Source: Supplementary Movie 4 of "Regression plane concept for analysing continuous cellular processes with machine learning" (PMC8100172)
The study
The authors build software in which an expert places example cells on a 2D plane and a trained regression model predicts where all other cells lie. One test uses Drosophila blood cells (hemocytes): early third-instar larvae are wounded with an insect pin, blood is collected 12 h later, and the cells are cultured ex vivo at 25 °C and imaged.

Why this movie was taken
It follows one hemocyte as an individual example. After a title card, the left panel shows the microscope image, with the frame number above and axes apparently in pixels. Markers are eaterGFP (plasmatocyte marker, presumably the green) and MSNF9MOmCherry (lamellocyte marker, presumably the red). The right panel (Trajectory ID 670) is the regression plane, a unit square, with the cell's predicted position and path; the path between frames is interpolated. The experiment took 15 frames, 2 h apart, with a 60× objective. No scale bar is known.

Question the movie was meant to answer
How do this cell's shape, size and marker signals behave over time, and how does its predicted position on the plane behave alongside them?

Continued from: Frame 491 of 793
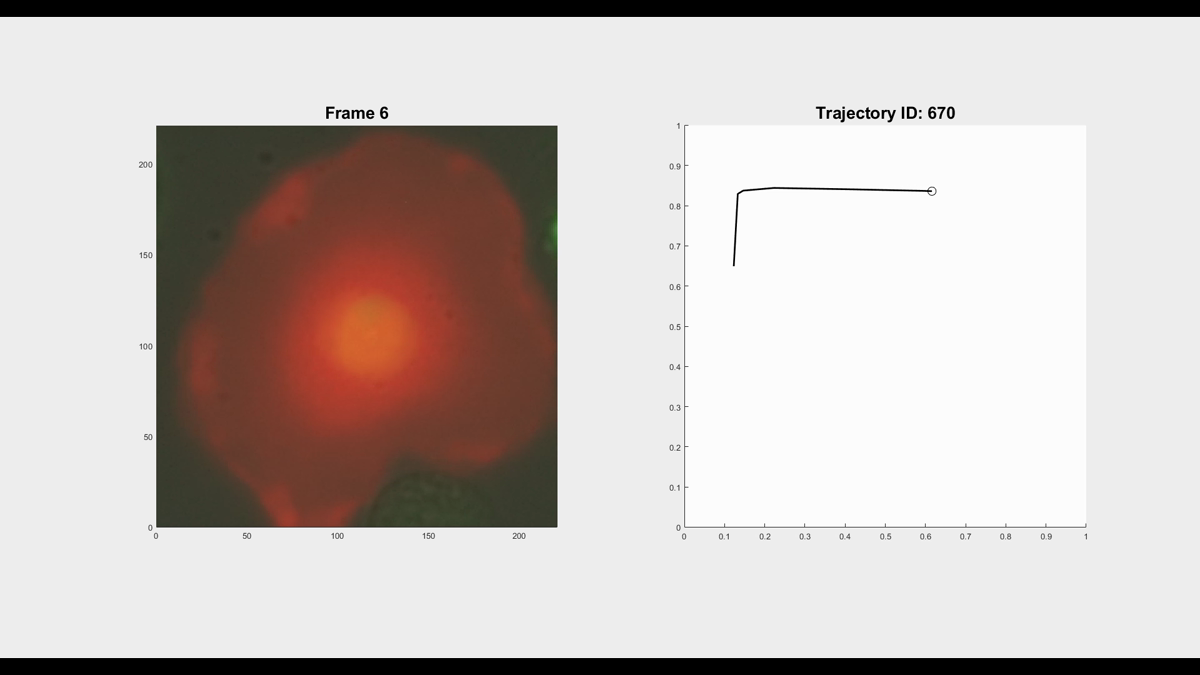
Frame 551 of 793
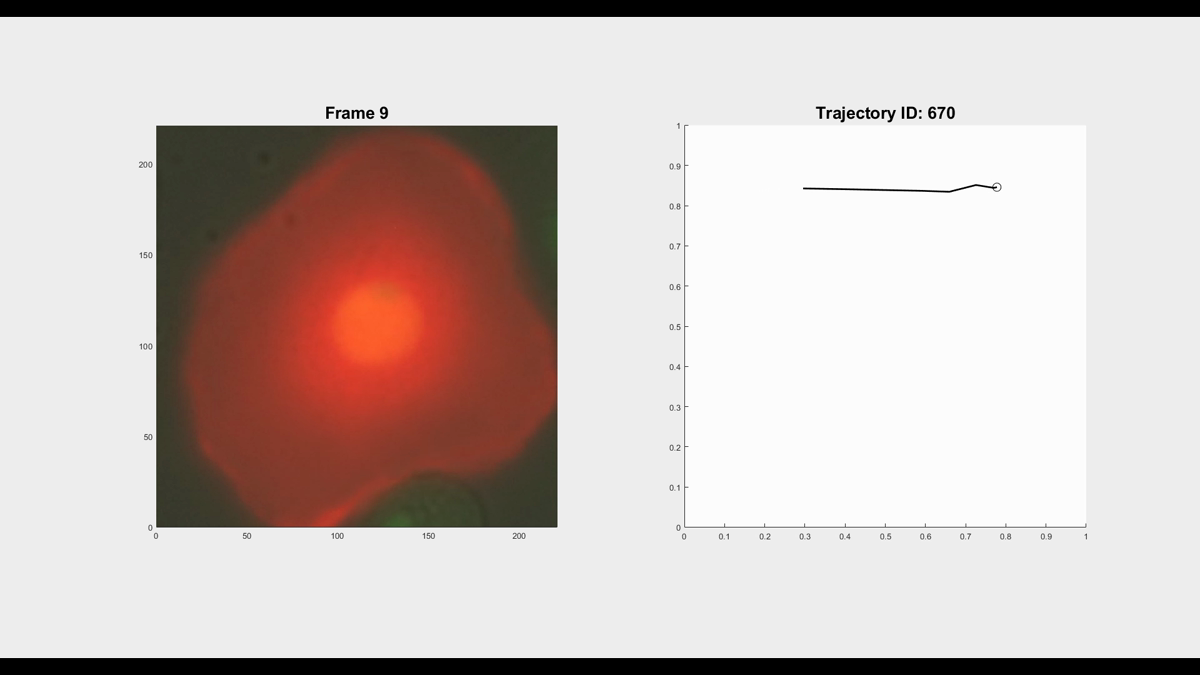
The hemocyte is still adding lamellocyte reporter, but the fastest phase of its shift appears to have passed. Over images 6 to 9 (about 6 h), MSNF9MOmCherry brightens around and within the nucleus while the cell stays broad, so production probably still exceeds loss. The mCherry itself steps up at the nuclear edge, which suggests some enrichment inside the nucleus; a cytoplasmic mCherry is small enough to diffuse in through nuclear pores, although a bulging nucleus could add to the effect. A small spot at the nuclear edge stays low in mCherry while GFP there is not clearly reduced; it is possibly a nucleolus. Nuclear eaterGFP holds nearly steady, so the cell is not losing it quickly.

The margin keeps remodelling without net spreading. Its scattered patches fade, a bright strip on the side away from the lateral neighbour comes and goes, and the sheet's edge then brightens against the lower neighbour. These are probably transient folds or ruffles; the overall outline becomes smoother.

The prediction advances only from about 0.62 to 0.78 at a steady height near 0.85, matching continued reporter gain in an already spread cell.

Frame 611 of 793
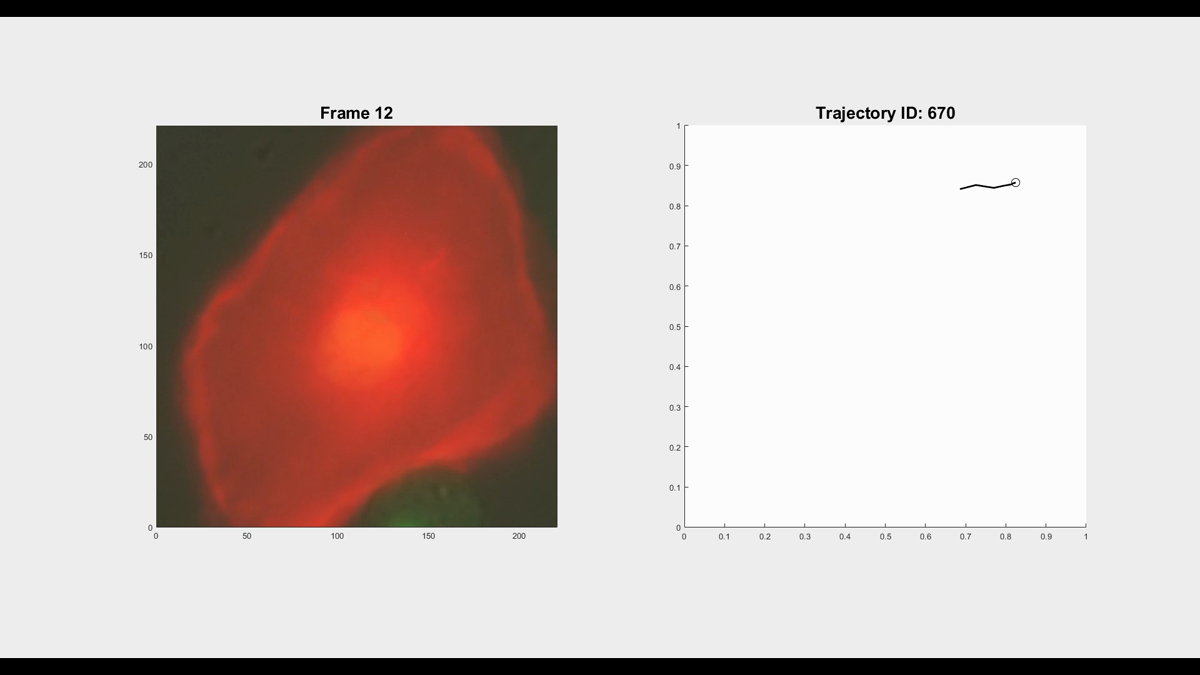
The hemocyte is still adding lamellocyte reporter, now mostly in its outer sheet, while it reorganises its edge. Over images 9 to 12 (about 6 h), total MSNF9MOmCherry in view rises by about a quarter, whereas the region around the nucleus gains only about a tenth; the nucleus itself is partly clipped by the display, so gain there could be hidden. Synthesis therefore probably still exceeds loss, or cytoplasm is moving outward or thickening there. Nuclear eaterGFP declines slightly.

The cell changes from a smooth, lobed outline to a more angular one, with straighter stretches between corners and a brighter rim along much of its margin. This fits actomyosin tension pulling between adhesion sites, with the edge thickening by folding or slight retraction, though neither marker shows actin.

In image 12 the nucleus has shifted by about a third of its own diameter within the sheet and its border looks irregular, which could be pulling by the cytoskeleton, tilt or a change of focus. Its low-mCherry spot becomes fainter but remains.

The prediction creeps from about 0.78 to 0.83 near 0.86 in height, a small step matching the slower reporter change.

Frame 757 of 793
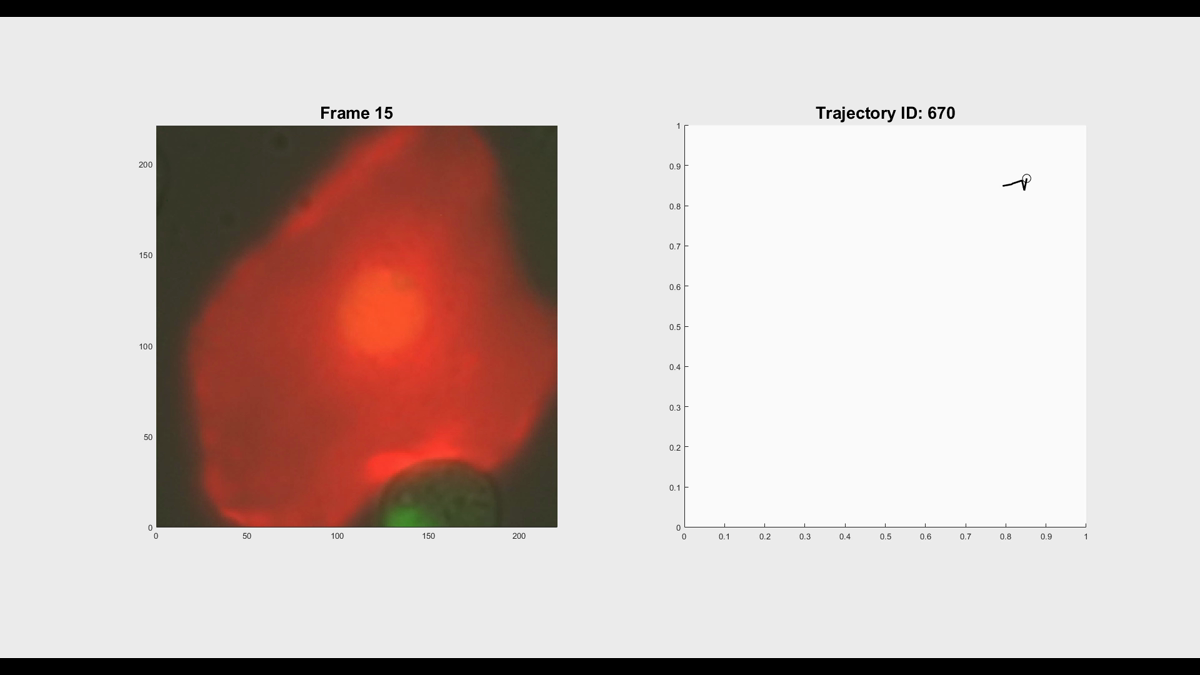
The hemocyte settles into a lamellocyte-like state: over images 12 to 15 (about 6 h) it stays broad and total MSNF9MOmCherry in view changes little, so reporter gain and loss now nearly balance, within the limits of display saturation. The nucleus loses about a fifth of its eaterGFP brightness meanwhile, while the lower neighbour's visible GFP stays bright, so bleaching alone is an unlikely cause. That neighbour shows no clear mCherry.

The edge is still active. Its rim brightens beside that neighbour through images 13 and 14, when the outer margin also looks serrated, then fades along much of the margin, leaving a bright cap where the sheet curves around the neighbour. This is probably membrane and cytoplasm piling up at the contact; nothing shows engulfment or encapsulation.

The nucleus moves back toward its earlier place and rounds up, so its displacement was transient. Its low-mCherry spot is clear again at the nuclear edge, in keeping with a lasting structure such as a nucleolus, though not proving it.

The prediction dips slightly, then ends near 0.85, 0.87, a small excursion around a stable state. The final image is then simply held.

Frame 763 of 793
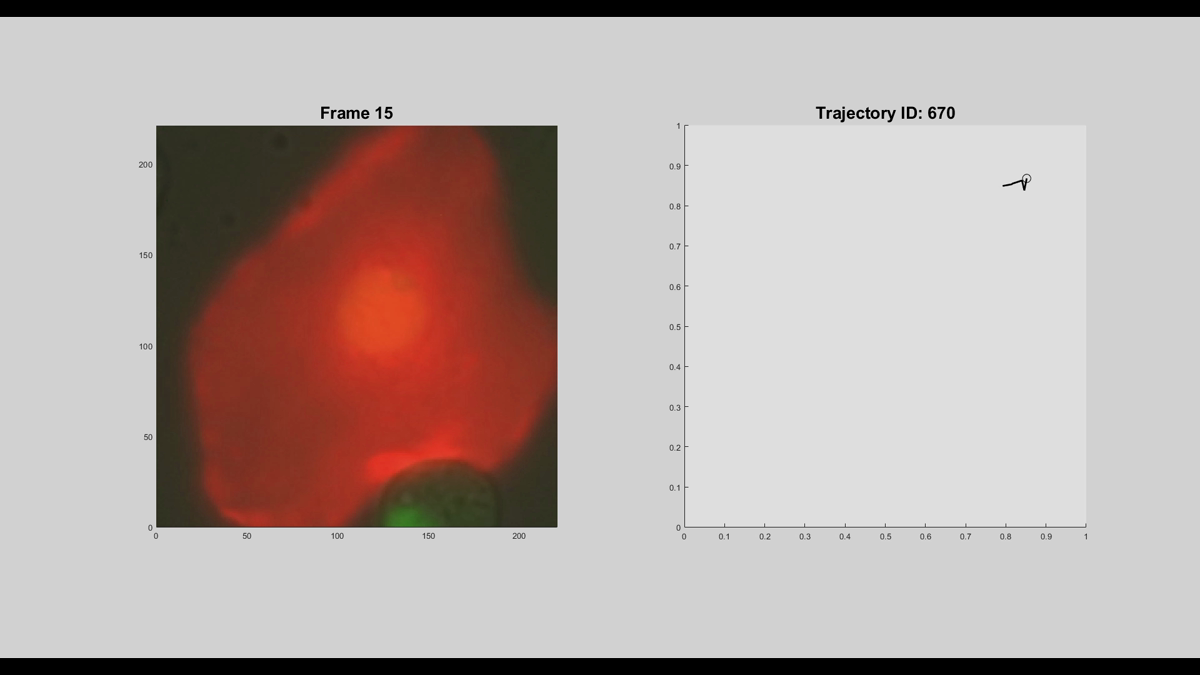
The hemocyte shows no further change: the movie is fading out over its held 15th image, so no experimental time passes and the even dimming is not reporter loss. Shape, edge and prediction, near 0.85, 0.87, are all fixed.

The held image does clarify the end state. The nucleus has a mixed GFP and mCherry signal, whereas the similarly bright cap against the lower neighbour is almost purely mCherry. Brightness alone therefore does not explain the nuclear mixture, and some eaterGFP persists there, as stable protein or from continuing low expression. Its nuclear GFP is nevertheless less than half as bright as in the first image, so the cell has lost much of it.

The cell thus ends lamellocyte-like but not free of plasmatocyte reporter. In this one cell, most spreading came first, mCherry gain followed, and the prediction broadly tracked both; that order does not show that spreading caused the change in expression.

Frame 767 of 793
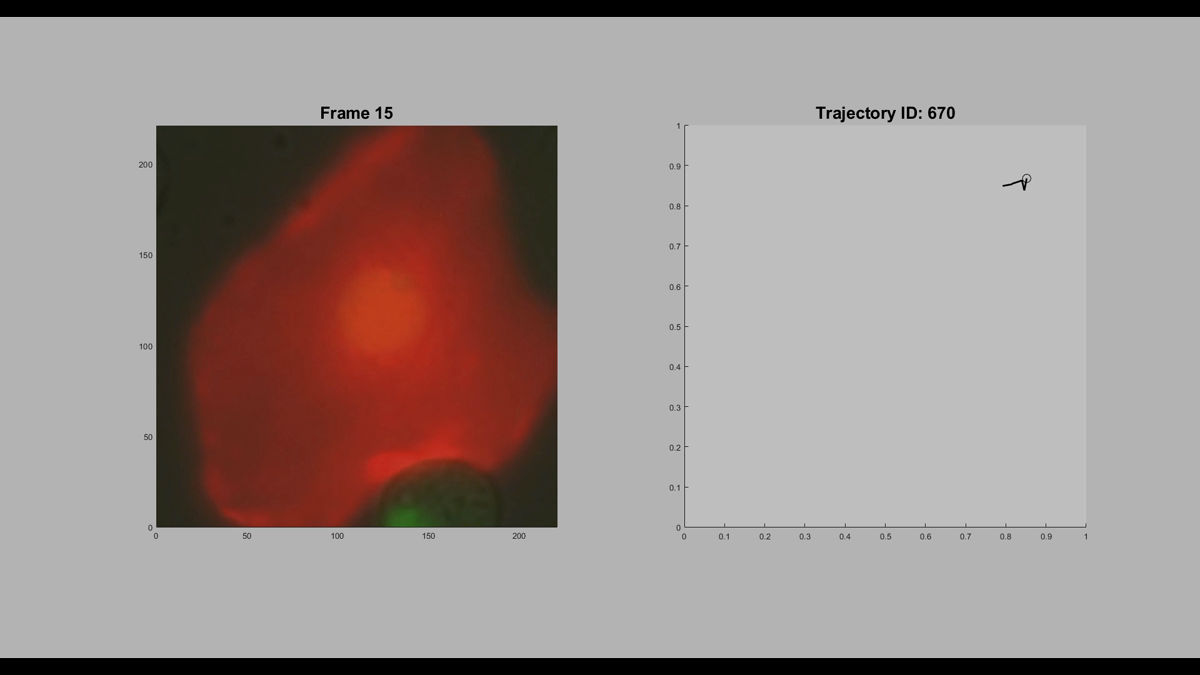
The hemocyte does nothing new here. Its 15th image is still being held while the movie fades, and the nucleus, the sheet and the lower neighbour all darken together with the plot background, so neither reporter is being lost. The prediction also stays near 0.85, 0.87.

The held image does limit one earlier reading. The MSNF9MOmCherry-filled sheet runs out of the cropped field at several points, so my statements that the cell "stays broad" without net spreading apply only to the part in view, and slow growth or retraction beyond it could have been missed. The reporter conclusion does not depend on the full outline: the cell ends rich in lamellocyte reporter, with a mixed nuclear signal that probably includes some remaining eaterGFP. Whether this state is stable after the last image cannot be judged.

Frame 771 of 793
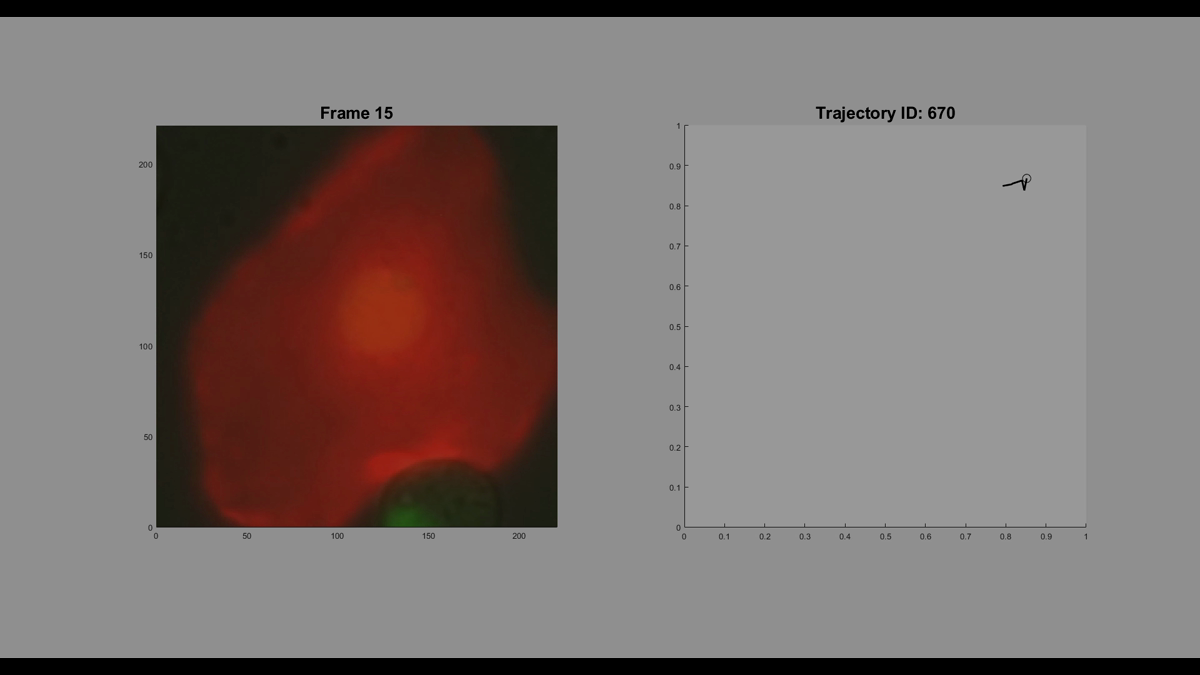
The hemocyte has not changed: its 15th image is still held while the movie fades, so the equal darkening of cell, neighbour and plot is not a loss of either reporter, and the prediction stays near 0.85, 0.87.

This end state lies about 28 h after the first image, and so at least 40 h after wounding. Roughly three quarters of the visible MSNF9MOmCherry gain fell within the first 16 h of imaging. That slow build-up over many hours fits new transcription and protein accumulation better than a rapid rearrangement of existing material, which could instead explain the quicker edge remodelling. The visible shift can thus proceed outside the larva, although hemolymph carried over at bleeding and factors from neighbouring hemocytes may still have acted on the cell. Whether the wound, the culture surface or both triggered it cannot be told from one cell without an unwounded control.

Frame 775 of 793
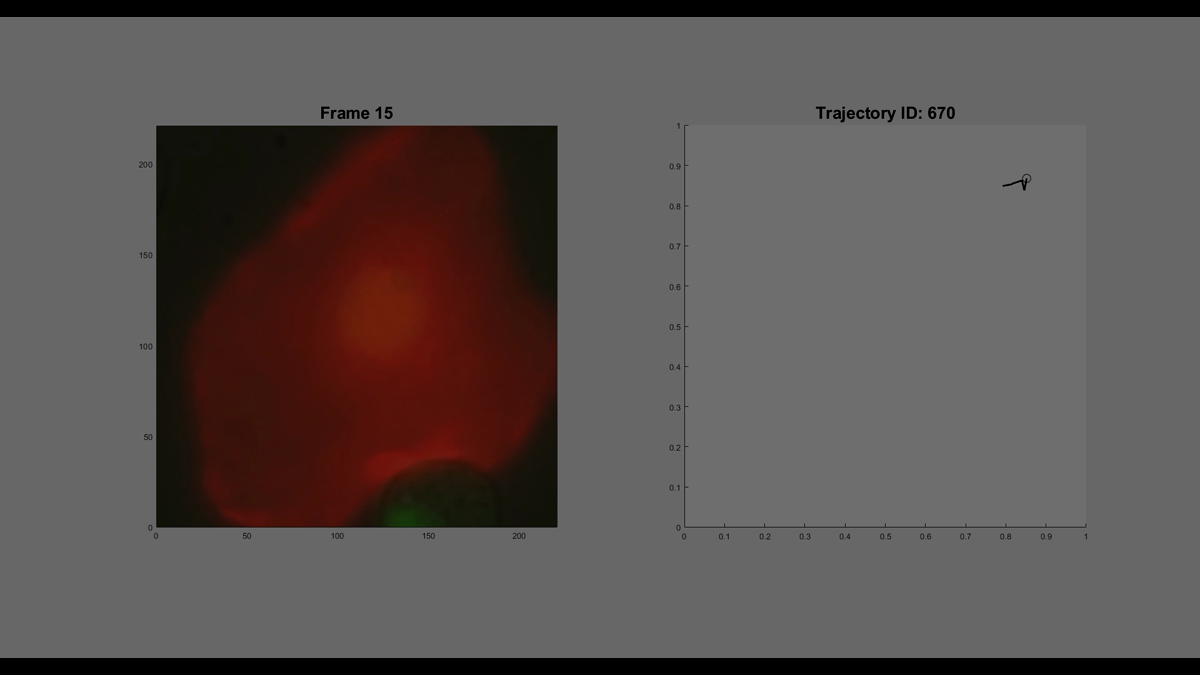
The hemocyte remains in its last recorded state: the 15th image is still held while the movie fades, so no experimental time passes. The tracked cell, its GFP-positive neighbour and the plot background darken together, which is not loss of either reporter, and the prediction stays near 0.85, 0.87.

The small low-mCherry spot at the nuclear edge is lost to view only because the whole image darkens. It could be recognised in most images from about 6 h onward and lay inside the GFP-marked nucleus, so it behaves as a lasting nuclear region that holds less mCherry, not as a passing vesicle. A nucleolus is a reasonable guess, but no nucleolar marker is present.

The main conclusion rests on much larger changes: this cell ends broad and rich in MSNF9MOmCherry, with some eaterGFP left in its nucleus.

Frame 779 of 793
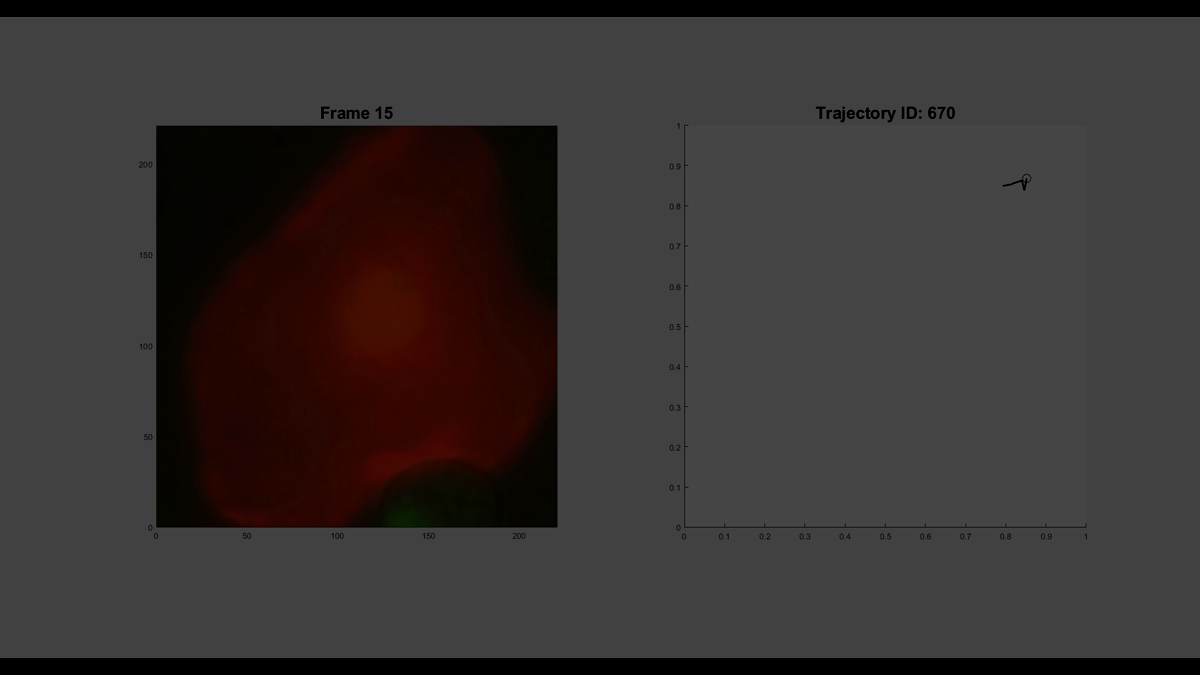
The hemocyte does not change over this interval: its 15th image is still held while the movie fades, so the shared darkening of cell, GFP-positive neighbour and plot is not loss of either reporter, and the prediction stays near 0.85, 0.87.

The nucleus still shows its mixed signal inside an MSNF9MOmCherry-rich sheet, as expected if some eaterGFP outlasts the switch in gene expression. In wasp-infected larvae carrying comparable reporters, circulating type I lamellocytes lack GFP, arising from low-GFP precursors, whereas type II lamellocytes keep strong nuclear GFP and arise from plasmatocytes (PMC4945071). This cell's weakened but persistent nuclear GFP fits neither class cleanly, so its reporters alone do not settle which route it took.

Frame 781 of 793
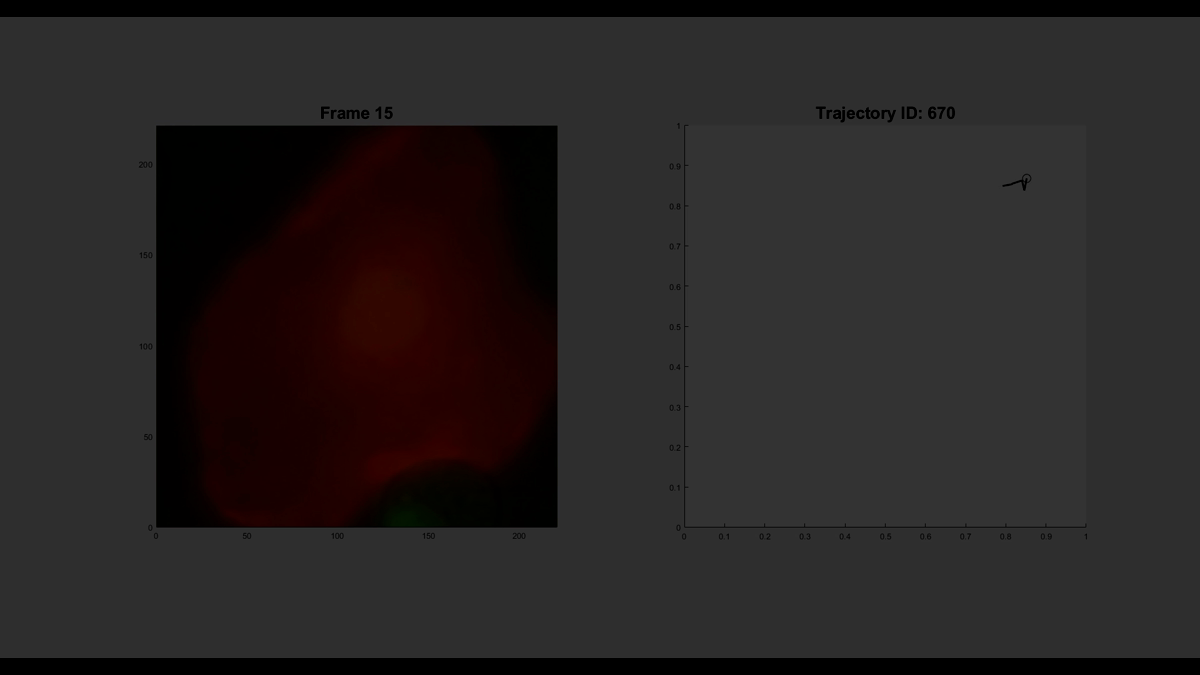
The hemocyte does not change: its 15th image is still held while the movie fades, so the dimming of the cell, its neighbour and the plot together is not reporter loss, and the prediction stays near 0.85, 0.87.

The tracked cell remains rich in MSNF9MOmCherry while the lower neighbour pressed against it shows eaterGFP without clear mCherry, so two touching hemocytes end in different reporter states. Shared culture conditions do not rule each other's fate in or out, because cells given the same cue can respond at different times or not at all, and only part of this neighbour is in view. Differences in their state before bleeding, such as lineage or prior exposure to wound signals, are another possible cause that this movie cannot test.

